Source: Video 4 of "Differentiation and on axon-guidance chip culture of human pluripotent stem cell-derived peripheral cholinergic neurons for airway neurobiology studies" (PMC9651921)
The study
The authors differentiate human pluripotent stem cells (H9/WA09) through vagal neural crest precursors into peripheral neurons using BDNF, and culture them in ordinary plates or in a two-compartment PDMS chip whose somal and axonal compartments are joined by tapered microchannels.

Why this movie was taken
It is part of a functional test of the neurons in different culture vessels. Here neurons on the chip are imaged in the somal compartment, where cell bodies and axons are mixed. Green is Fluo-4 AM, a calcium dye that is brighter when calcium rises; red is the channel for a cell death marker (7-ADD in the paper). Single view, Zeiss LSM 780. The methods state one image every 100 ms for 3 min, with 60 mM KCl added to the somal compartment after 30 s; the file has 312 frames, so the true frame interval is uncertain. No scale bar or clock.

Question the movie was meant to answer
Does calcium signal in the cell bodies and neurites change during the recording, and if so when and where?

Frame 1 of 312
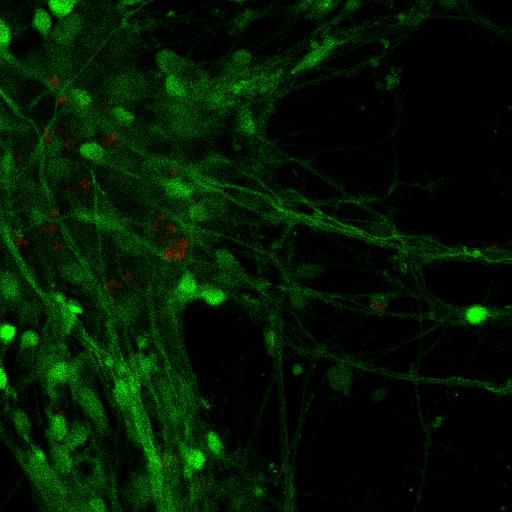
These stem cell-derived peripheral neurons have gathered into a crowded layer of cell bodies, with neurites that run together as fascicles and send thinner branches across open gaps. At rest, neurons like these hold cytosolic calcium near 100 nM, about ten-thousandfold below the medium, using membrane pumps, exchangers and the endoplasmic reticulum. The planned 60 mM KCl should shrink the potassium gradient and depolarise every membrane it reaches; in other cells 50 mM brings the membrane to about -30 mV, not to zero (PMC7711227). In other neurons this opens voltage-gated calcium channels on soma and neurite, so Fluo-4 would brighten only where cells have working channels and a polarised membrane to begin with.

For now the culture is probably at baseline, since KCl is due later. Fluo-4 is dim to moderate in most somata and along the fascicles, showing that the dye has loaded into living processes as well as cell bodies. A few compact, rounded cells, including an isolated one on a neurite tract, are much brighter; they may hold high calcium through activity or stress, or simply have more dye in a thicker body, which one frame cannot separate. The death-marker signal sits in small clusters among the somata, probably dead cells or debris, while most cells lack it. Each cell's later change from its own baseline will be the informative measure.

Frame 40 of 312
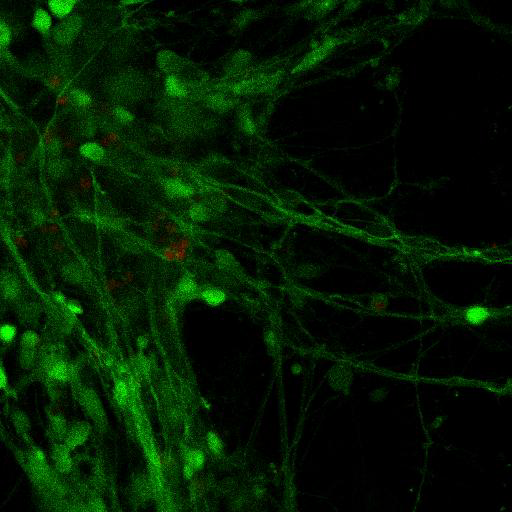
The culture is holding close to its resting calcium: no abrupt Fluo-4 rise spreads through the somata or fascicles, as expected before KCl. The distal neurites do creep up by about 15%, but they sharpen in step, so this is probably slow focus settling more than calcium entry. If the 312 frames cover the full 3 minutes, the addition falls near frame 52; at 100 ms per frame, it would come near frame 300.

A few cells in the crowded layer also change, but in opposite directions. One body emerges beside a rounded neuron between frames 14 and 21, while a soma at the edge of the large gap dims. A small focus shift explains this mix better than calcium entry.

The brightest somata, including the isolated one on its tract, stay bright. This makes a brief calcium transient an unlikely cause, leaving dye load, cell thickness or sustained high calcium. Spontaneous firing is not evident, though small or very local events could be missed. The death marker stays in the same clusters, so there is no sign of new membrane failure.

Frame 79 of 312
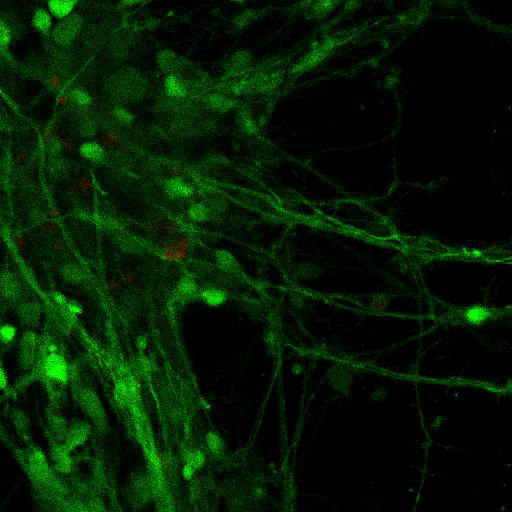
One cell in the crowded layer now raises its calcium, while most of the culture stays near baseline. Its Fluo-4 signal matches its earlier level through about frame 53, climbs from frame 59, peaks near 73 and remains high at 79. The broad process reaching toward its neighbour also brightens slightly. Surrounding somata hold steady, so a focus shift is a poor explanation.

The rise takes about 15 to 20 frames, roughly 10 s if the file spans 3 minutes or 2 s at 100 ms per frame. That is too slow for a single action potential, so repetitive firing, store release through IP3 receptors, or a calcium leak is more likely. The cell lacks the death marker, which argues against open membrane rupture.

The onset falls just after the possible KCl addition near frame 52, but bath KCl should depolarise neighbours too. This is probably either spontaneous activity or an unusually sensitive first responder. The fascicles look slightly sharper, without a clear calcium wave.

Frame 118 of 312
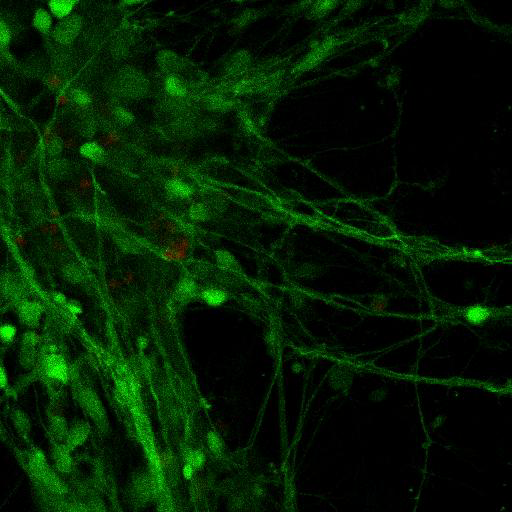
The active cell is slowly clearing its calcium. Its Fluo-4 signal eases from the high level at frame 79 to a dimmer, less uniform body by 118, yet stays among the brightest in its cluster; only about a third of its rise is lost. Recovery is slower than the rise, as expected if plasma-membrane pumps, exchangers and endoplasmic reticulum uptake are working against some continuing entry or release. This reversal, still without the death marker, further argues against membrane rupture.

A second soma nearby raises its Fluo-4 signal from about frame 98, nearly doubles by 110 and then holds level through 118. The climb takes about a dozen frames, similar to the first cell's, so it is probably a separate calcium rise or one triggered by its neighbour, but no wave links them. Adjacent bodies also change outline, so a slight focus shift could contribute.

Elsewhere, somata and fascicles stay near their earlier levels, apart from a slow creep in neurites. If KCl arrived near frame 52, about 38 s have passed without a culture-wide response. Later addition now seems more likely, though poor mixing or weak excitability remains possible.

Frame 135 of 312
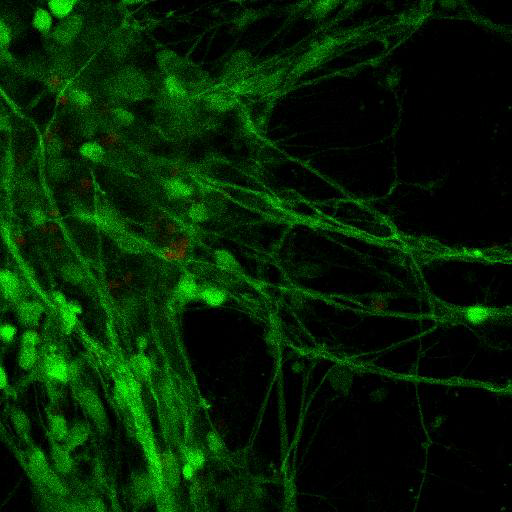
Calcium is starting to rise across the whole culture, the first change that is not confined to one or two cells. From about frame 124 the thick fascicle and the gap-edge cells leave their baseline, and within roughly ten frames the crowded somata, the upper fascicle and the distal neurites follow. By 135 Fluo-4 is up about a fifth in the thick fascicle, the upper fascicle and the distal neurites alike. The left-hand soma and a neighbouring pair gain most, by about two thirds, while the upper somata have gained only about a tenth.

So near-simultaneous a start, with no front moving through the field, is what a depolarising solution reaching all cells would produce. KCl arrival is therefore the most likely cause, although nothing in the movie marks the addition, strong network activity could also recruit many cells, and frame 135 matches 30 s on neither candidate timescale.

Some neurites sharpen, so a focus shift probably adds to the gain in thin processes. Focus alone fits poorly, because cell bodies that keep the same outline brighten together with the neurites. The isolated bright soma barely changes, but it was already near the display limit. The death marker stays in its old clusters, which argues against membrane rupture as the calcium source.

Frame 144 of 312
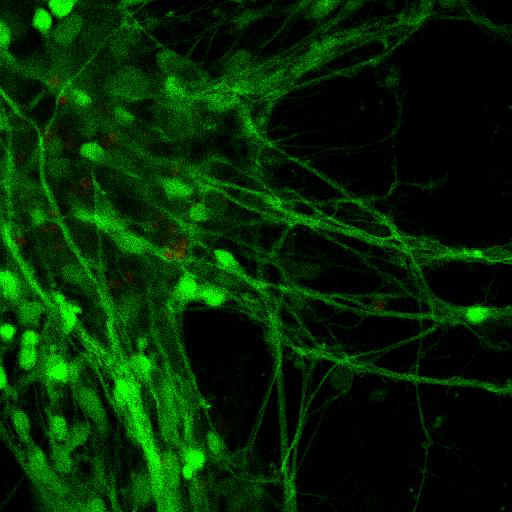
The calcium rise is now strong and covers the culture, in processes as well as somata. The soma just above the large gap brightens most, reaching about twice its frame-118 level together with the neurite leading out of it, and the broad process toward the death-marker cluster also doubles. The thick fascicle is up by nearly half, the upper and distal fascicles by about 30 to 40%, and the thin neurites below the tract by about 80%. The upper somata join more weakly, at about a quarter.

Calcium entering both soma and neurite is what voltage-gated channels would give under sustained depolarisation, so KCl exposure is strengthened as the likely cause. Near-synchronous climbing without a travelling front fits a bath stimulus better than separate spontaneous events.

The size of the response still differs between cells: a large pale cell beside a distal tract and some dim somata by the upper fascicle hardly change, perhaps because they lack channels, a polarised membrane or dye. From about frame 139 a small round cell shifts against the distal tract beside it, so fluid motion or tension in the neurites also disturbs the tissue. Fine neurites sharpen too, and focus probably adds to their gain. The death marker stays in its old clusters, giving no sign of new membrane rupture.

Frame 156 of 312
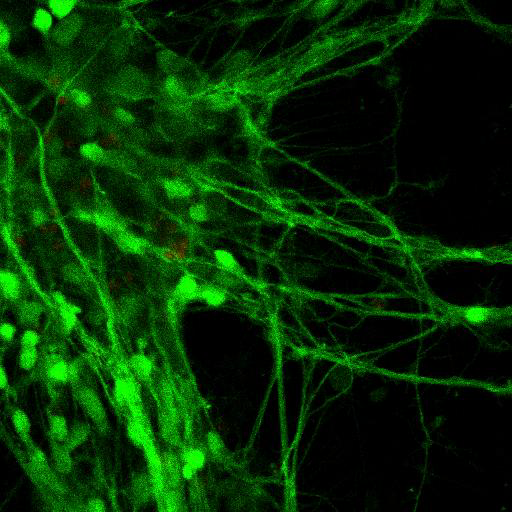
Calcium is still climbing throughout the culture, though more slowly than before 144. Fluo-4 over the whole field gains about another 14% by frame 156. The elongated bodies along the thick fascicle brighten further, the upper fascicle and distal neurites rise to about 1.7 times their level at 118, and the thin neurites below the tract more than double. The process descending from the soma at the gap's upper corner brightens strongly along the gap edge. The upper somata are also joining more fully, now about 40% above baseline. The brightest gap-edge somata change less, but their signal is near the display limit, so a further rise could be hidden.

A continuing rise means entry or release still exceeds what pumps and exchangers remove. In other neurons, lasting KCl depolarisation keeps calcium high through L-type channels with contributions from N- and P/Q-type channels and NMDA receptors (PMC7711227), so KCl fits well, though prolonged network firing could too.

The response is culture-wide but uneven in size, with a few large pale somata still flat. Sharper neurites suggest that focus adds to the gain in thin processes, while the parallel gain in cell bodies does not depend on it. The death marker has not spread into the responding cells.

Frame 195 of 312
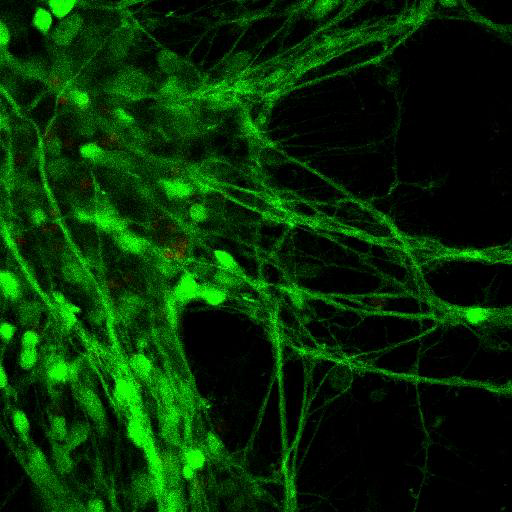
The culture reaches its calcium peak and turns over into a slowly falling plateau. Fluo-4 over the whole field crests near frame 174, about 70% above its level at 118, and has slipped only slightly by 195. The peak comes about 50 frames after the rise began, roughly 29 s if the file spans 3 minutes or 5 s at 100 ms per frame.

Cells do not crest together. Somata at the far left peak first, near 164, and are already falling. The process descending from the gap's upper corner and the looser bundle crest near 170 to 175 and then ease. Several upper somata go on rising through 195, and the distal neurites stay high. Such staggering could reflect different channel sets, removal rates or cell depths under one shared stimulus.

Entry or release is now roughly balanced by removal, although saturation in the gap-edge somata and the thick fascicle could hide changes there. A soma by the upper fascicle falls below its starting level while fine neurites come into view over it, so slow focal drift explains some local changes. The death marker remains in its old clusters.

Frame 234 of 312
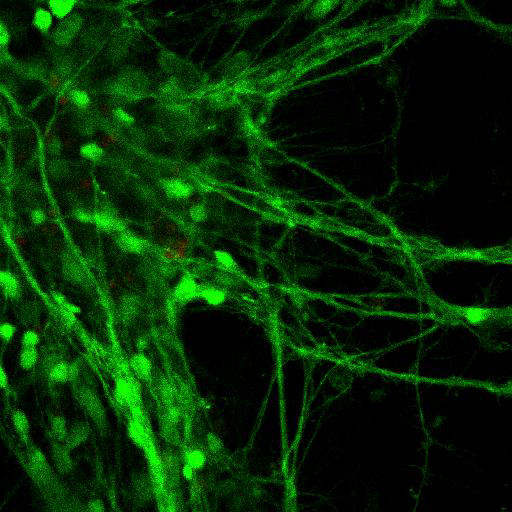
The culture is now losing calcium slowly, while the brightest cells stay on their plateau. By frame 234 about a third of the field-wide rise has gone. The cell that rose first, before the others, falls clearly, as do the left-hand soma, the looser bundle and the process along the gap edge. Several upper somata that were still climbing crest near 215 and begin to ease. The gap-edge somata and the bodies packed along the thick fascicle remain near the display limit, so a partial fall there could be hidden.

A slow, uneven decline is what pumps, exchangers and mitochondria would produce if entry weakened, for example as calcium channels inactivate under lasting depolarisation. Dye bleaching should also dim the distal fascicles, which hold nearly steady, and the same illumination produced no dimming of the field before the rise, so it is probably not the main cause. Slight outline changes keep focal drift possible in places.

No new soma or neurite clearly joins the response. At 100 ms per frame, KCl would still lie ahead, near frame 300, which would leave so near-simultaneous a rise without a stimulus; the true interval is probably longer. The death marker stays in its old clusters, so the dimming cells show no sign of dye loss through ruptured membranes.

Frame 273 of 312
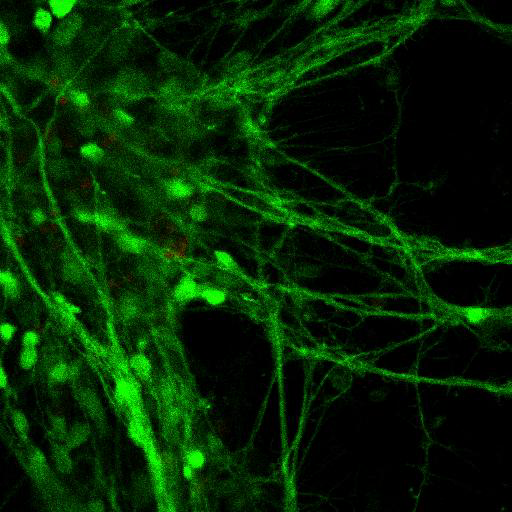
The culture continues to lose calcium slowly, and about half of the field-wide rise has now gone. The cell that rose first is back near its level at the start of the movie, so its calcium elevation has fully reversed. The soma at the gap's upper corner falls below the display limit over much of its body, and the process descending from it fades, so cell body and neurite are recovering together. The looser bundle and the broad process near the death-marker cluster dim too, while the bodies packed along the thick fascicle remain bright.

The loss is gradual over these 39 frames, about 22 s if the file spans 3 minutes or 4 s at 100 ms per frame. Removal is probably outpacing a weakening entry, as when calcium channels inactivate during lasting depolarisation. The isolated bright soma and distal fascicles change much less, which argues against bleaching alone, although softer outlines around the bundle leave room for focal drift.

No neuron starts a new rise, and the death marker has not spread. At 100 ms per frame, KCl would still be due near frame 300, so the last frames remain a useful test.

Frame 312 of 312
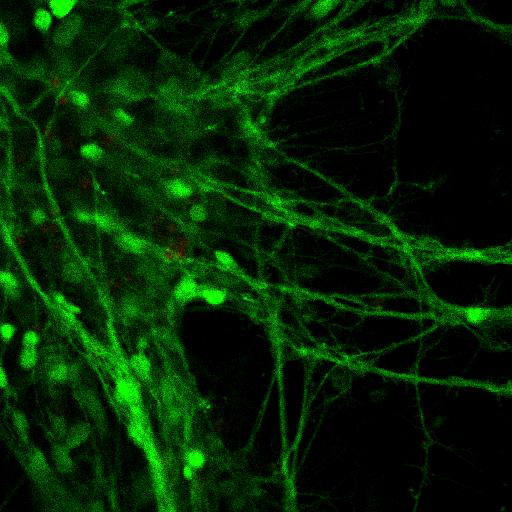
The culture goes on clearing calcium slowly to the end, and no new rise begins. Fluo-4 slips further in the left-hand soma, the looser bundle and the round cell beside the thick fascicle, while the gap-edge somata and the bodies packed in the fascicle stay bright. In all, about 60% of the field-wide rise has been lost. The distal neurites on the far tracts have given up almost none of theirs, so entry may last longer or removal may be weaker there, though focus could hide a fall.

The last test is weak: at 100 ms per frame, KCl at frame 300 leaves about 1.2 s, perhaps too little for mixing. If the file spans 3 minutes, the culture-wide rise near frame 124 came about 40 s after the planned addition, which would need late or slow delivery. An interval near 0.24 s would place the rise at 30 s.

Overall, calcium rose first in one cell near 59 and another near 98, then across nearly all somata and neurites from about 124, peaked near 174 and partly recovered. This is what a KCl response would look like, but the movie does not show the addition. The death marker did not spread.

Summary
Resting neurons keep cytosolic calcium low with pumps, exchangers and endoplasmic reticulum uptake. In other neurons, lasting depolarisation opens voltage-gated channels on soma and neurite, and calcium stays high while entry balances removal. This culture began near baseline, apart from some persistently bright cells and a slow creep in neurites that sharpened as they brightened. One crowded-layer cell raised its calcium from about frame 59 and had lost about a third of the gain by 118; a second rose between about 98 and 110. From about 124 calcium then rose across the whole culture, in the thick, upper and distal fascicles, the gap-edge cells and the upper somata, all starting within roughly ten frames. The field peaked near 174, about 70% above its level at 118, then lost about 60% of that rise by 312. If the file spans 3 minutes, the first and culture-wide rises began near 34 s and 71 s; at 100 ms per frame, near 6 s and 12 s. The death marker did not spread.

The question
Yes: calcium changes in cell bodies and neurites alike. Frames 59 to 79 show a rise in one soma. Comparing 118 with 156 or 175 shows the main, culture-wide rise: by 156 the thick fascicle, upper fascicle and distal neurites stand about 1.6 to 1.7 times above their frame-118 level, and the upper somata about 1.4 times. Thin neurites also sharpen, so their exact gain is uncertain, but somata that keep the same outline rise together with them. A few large pale somata stay flat. Somata recover more than distal neurites by the end. The near-simultaneous onset without a front makes KCl the most likely cause, and two other recordings from the paper also show one rise shared across the field. The addition itself is not visible, however, and the onset matches 30 s on neither candidate timescale; it would need frames about 0.24 s apart.

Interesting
First, two cells rose before the culture. They may be spontaneously active or especially excitable; I am fairly sure of the rises, unsure of their cause. Recording without KCl, then with tetrodotoxin, would test whether sodium spikes drive them.

Second, nearly all cells start together, yet they differ in size and timing of peak: far-left somata crest near 164, some upper somata near 195 to 215, and a few pale cells not at all. These may differ in maturity, channel expression or identity, perhaps including glia-like cells, or in depth. The differences are fairly clear, their meaning uncertain. Staining the same field for neuronal and glial markers, with a tracer dye in the KCl, would separate these and mark the time of arrival.

Third, somata clear calcium while distal neurites hold it. Local differences in entry or removal are possible, but saturation and focus drift limit confidence; bleaching is probably minor, since the field did not dim before the rise. Nifedipine or calcium-free medium should shorten the plateau if entry sustains it; store depletion with thapsigargin would test release. A ratiometric dye and z-stacks would control for focus and dye load.

